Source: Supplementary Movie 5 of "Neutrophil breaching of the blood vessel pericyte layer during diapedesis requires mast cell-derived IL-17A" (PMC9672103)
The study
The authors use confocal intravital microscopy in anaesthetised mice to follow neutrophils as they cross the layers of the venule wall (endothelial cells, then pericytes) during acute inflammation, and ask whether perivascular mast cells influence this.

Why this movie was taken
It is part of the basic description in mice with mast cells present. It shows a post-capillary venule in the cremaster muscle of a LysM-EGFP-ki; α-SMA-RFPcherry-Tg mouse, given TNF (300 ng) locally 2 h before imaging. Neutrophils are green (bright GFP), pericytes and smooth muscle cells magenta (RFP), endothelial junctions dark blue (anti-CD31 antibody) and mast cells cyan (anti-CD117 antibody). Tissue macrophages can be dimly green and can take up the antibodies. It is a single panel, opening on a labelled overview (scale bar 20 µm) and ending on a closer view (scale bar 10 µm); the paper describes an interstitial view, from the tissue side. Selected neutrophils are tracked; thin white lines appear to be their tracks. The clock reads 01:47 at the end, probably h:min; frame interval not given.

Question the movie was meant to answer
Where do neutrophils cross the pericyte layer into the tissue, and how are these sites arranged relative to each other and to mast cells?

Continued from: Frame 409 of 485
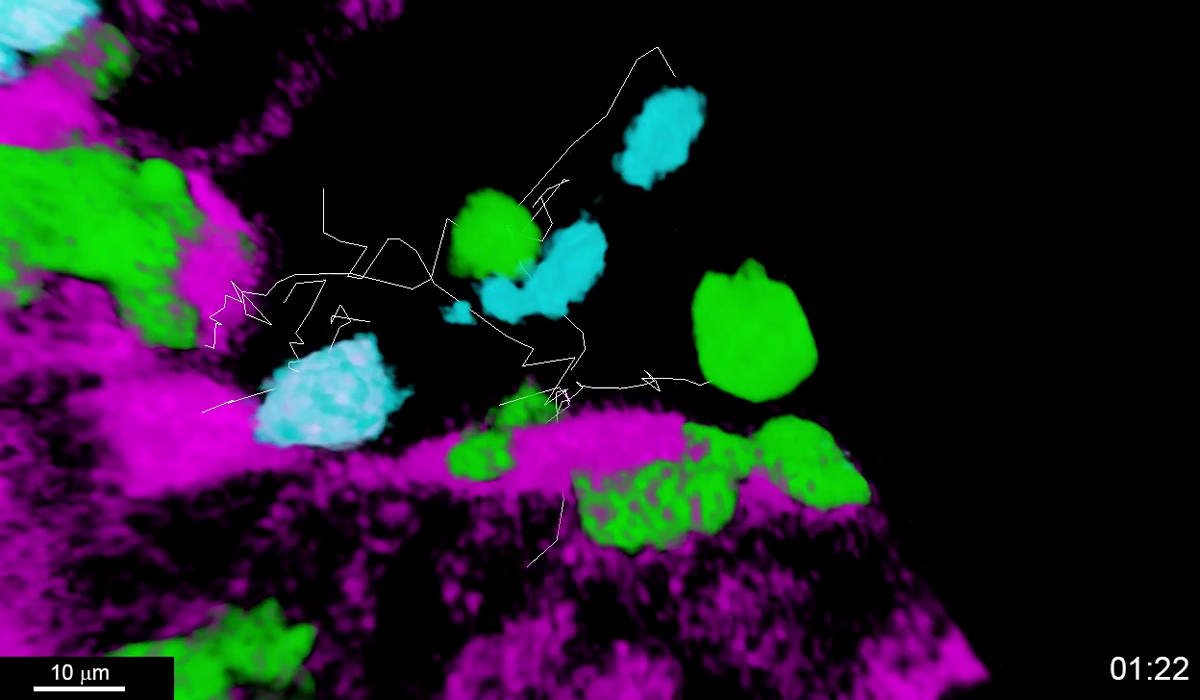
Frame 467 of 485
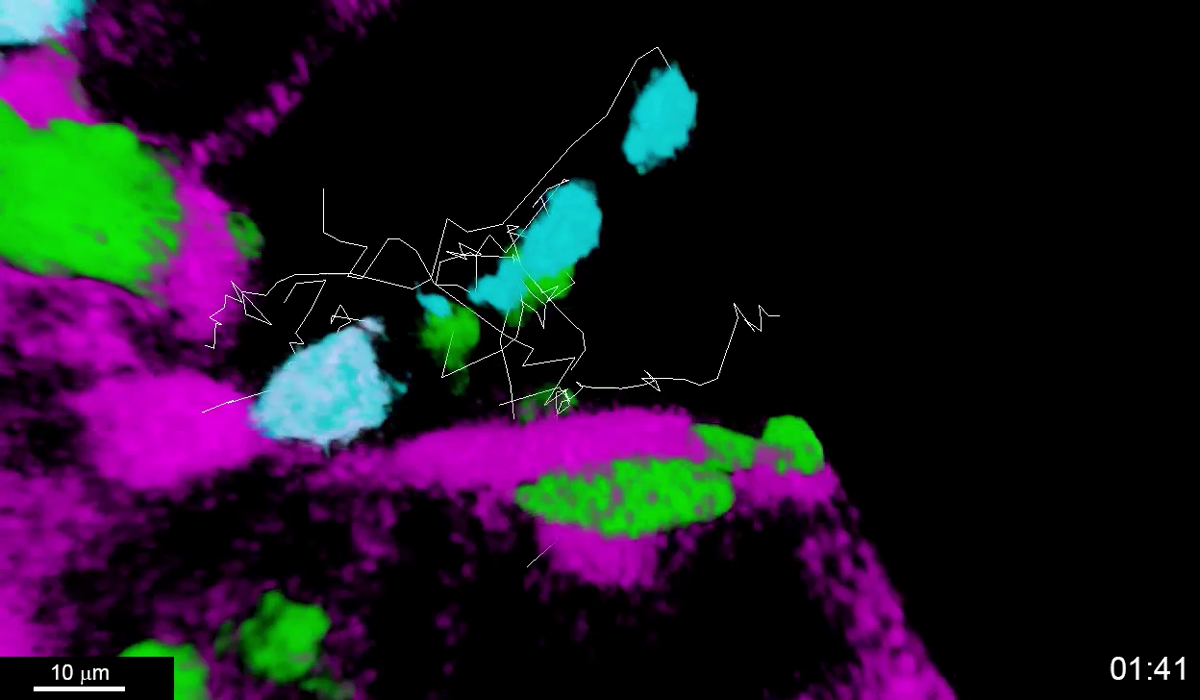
The shared exit releases another neutrophil, and this one goes to the mast cell. The small GFP-bright body emerging at 01:22 is free of the wall at 01:23, and by 01:24 GFP appears at the mast cell's near end, with a new track leading up from within roughly 5 µm of the earlier origins. It probably settles on the flank opposite the neutrophil already there, while the one that headed elsewhere leaves view after 01:27. The exit stays busy: a GFP strand links it to the mast cell at 01:27, thinly at 01:29–01:30 and faintly at 01:35, breaking in between. Followers could be passing along it, or the settled cell may reach back, but no further neutrophil visibly breaks free.

By 01:36 the first companion is gone from its side and a neutrophil lies between mast cell and wall, then by 01:40 beside the paler base. The authors' track joins these positions, so the companion probably crossed beneath the mast cell, prolonging local searching without proving attraction. The mast cell straightens with neutrophils still on both sides, so contact alone does not explain its bend.

The large neutrophil beneath the pericytes stays, flattening and stretching toward the exit, compatible with queuing, but it does not visibly cross.

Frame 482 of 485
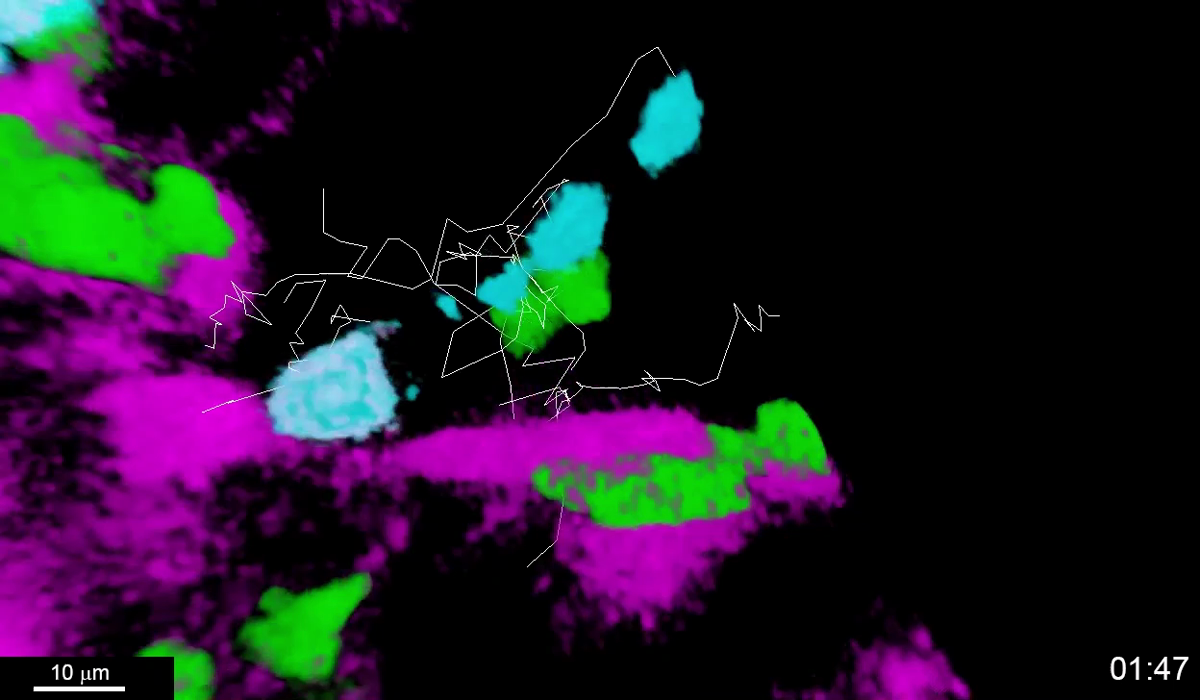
The neutrophil that had been near the paler base turns back and rejoins the mast cell. From 01:43 it reaches toward the mast cell's near end, and by 01:44 its GFP merges with that of the neutrophil already there, so the two can no longer be told apart. This reversal again suggests local searching, though attraction remains unproven. The faint body at the shared exit disappears by 01:44; whether it withdrew or joined the pair is unclear.

The large neutrophil beneath the pericytes reaches sideways at 01:44, then retracts. By 01:47 its GFP runs on into the enlarging dome at the pericyte patch's end, perhaps a route around that edge, but overlap of two cells is equally possible. An α-SMA strand beyond it vanishes within about a minute, more likely a depth shift than pericyte retraction.

Overall, successive neutrophils reused one exit close to the mast cell, and others began beside the paler CD117-labelled body. Two that left near the patch's far end lifted off over 20 µm along the wall, possibly after crawling over the pericytes. That shows clustering, but whether mast cells cause it needs comparison with mice lacking them.

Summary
TNF-activated venules capture neutrophils, which cross the endothelium and then need a gap in the pericyte sheath. The opening overview showed neutrophils crowding the venule, some already interstitial, and CD117-labelled mast cells beside the wall; rotation changed only the view.

Once cells moved, from 00:04, a neutrophil left through a break in the α-SMA line and wandered around the mast cell until about 00:13, leaving view after 00:23. A second, whose tail reached the same break, stretched intermittently between wall and mast cell up to 00:32 and drew back by 00:37, while a fainter neutrophil passed behind it into open tissue. At 00:52 another lifted off at the far end of the pericyte patch. One from beside the paler CD117-labelled body jittered from 00:46, then passed along the mast cell beyond its tip by 01:03.

The first site then released more: one beside the mast cell by 01:08, one that crawled along the patch and was clear by 01:19, and another at the mast cell by 01:24. By 01:47 two neutrophils had merged in view at the mast cell, while GFP-bright cells remained beneath the pericytes.

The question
The movie answers partly. Neutrophils emerged repeatedly at one pericyte site: several track origins lie within roughly 5 µm, allowing for tissue drift (frames 185, 262, 409 and 467). Others began from a second site on the pericytes across the paler base (frames 209 and 353). Exits in this field were therefore clustered. The main one lay about 10 µm from a mast cell, the other beside a CD117-labelled body of uncertain identity. Two neutrophils lifted off over 20 µm along the wall, possibly after crawling over the pericytes from the main exit, so where a cell detaches need not be where it crossed.

Apart from the break in the α-SMA line, the gap was not resolved, and passage was inferred from tails, stalks and track origins. Only one region was followed, chosen by the authors, so the movie cannot show how typical this is or whether mast cells cause it.

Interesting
Reaching through the sheath may not guarantee escape. The bridging neutrophil drew back between 00:32 and 00:37, although its tail had looked clear of the wall at 00:24 and 00:27. It may have been one cell lengthening repeatedly, as reported for exiting neutrophils (PMC6456621), or several sharing the gap. I am only moderately sure. Sparse labelling with a membrane dye and faster volumes would separate these.

Several escaped neutrophils searched locally around CD117-labelled cells instead of leaving directly, for example until 00:13 and from 01:24; others headed elsewhere. The lingering is clear; its cause is not. Adhesion, a short-range chemoattractant or confinement by matrix could explain it. Blocking CXCR2 or depleting mast cells, with matrix imaging, would test this.

The mast cell's CD117-labelled area fell by nearly half after 00:08 and its outline broke into pieces. Other mast cells lose label similarly in a companion movie of what appears to be the same venule, so fading antibody signal is likelier than degranulation or division. A cytoplasmic mast cell reporter would show which.

Neutrophils beneath the pericyte patch formed a broad mass at 00:32 but a smaller one by 01:47, perhaps a local pool feeding the exit. Confidence is low, because depth drift could look similar. Photoconverting sub-pericyte neutrophils, with stable pericyte landmarks, would show whether they emerge there.

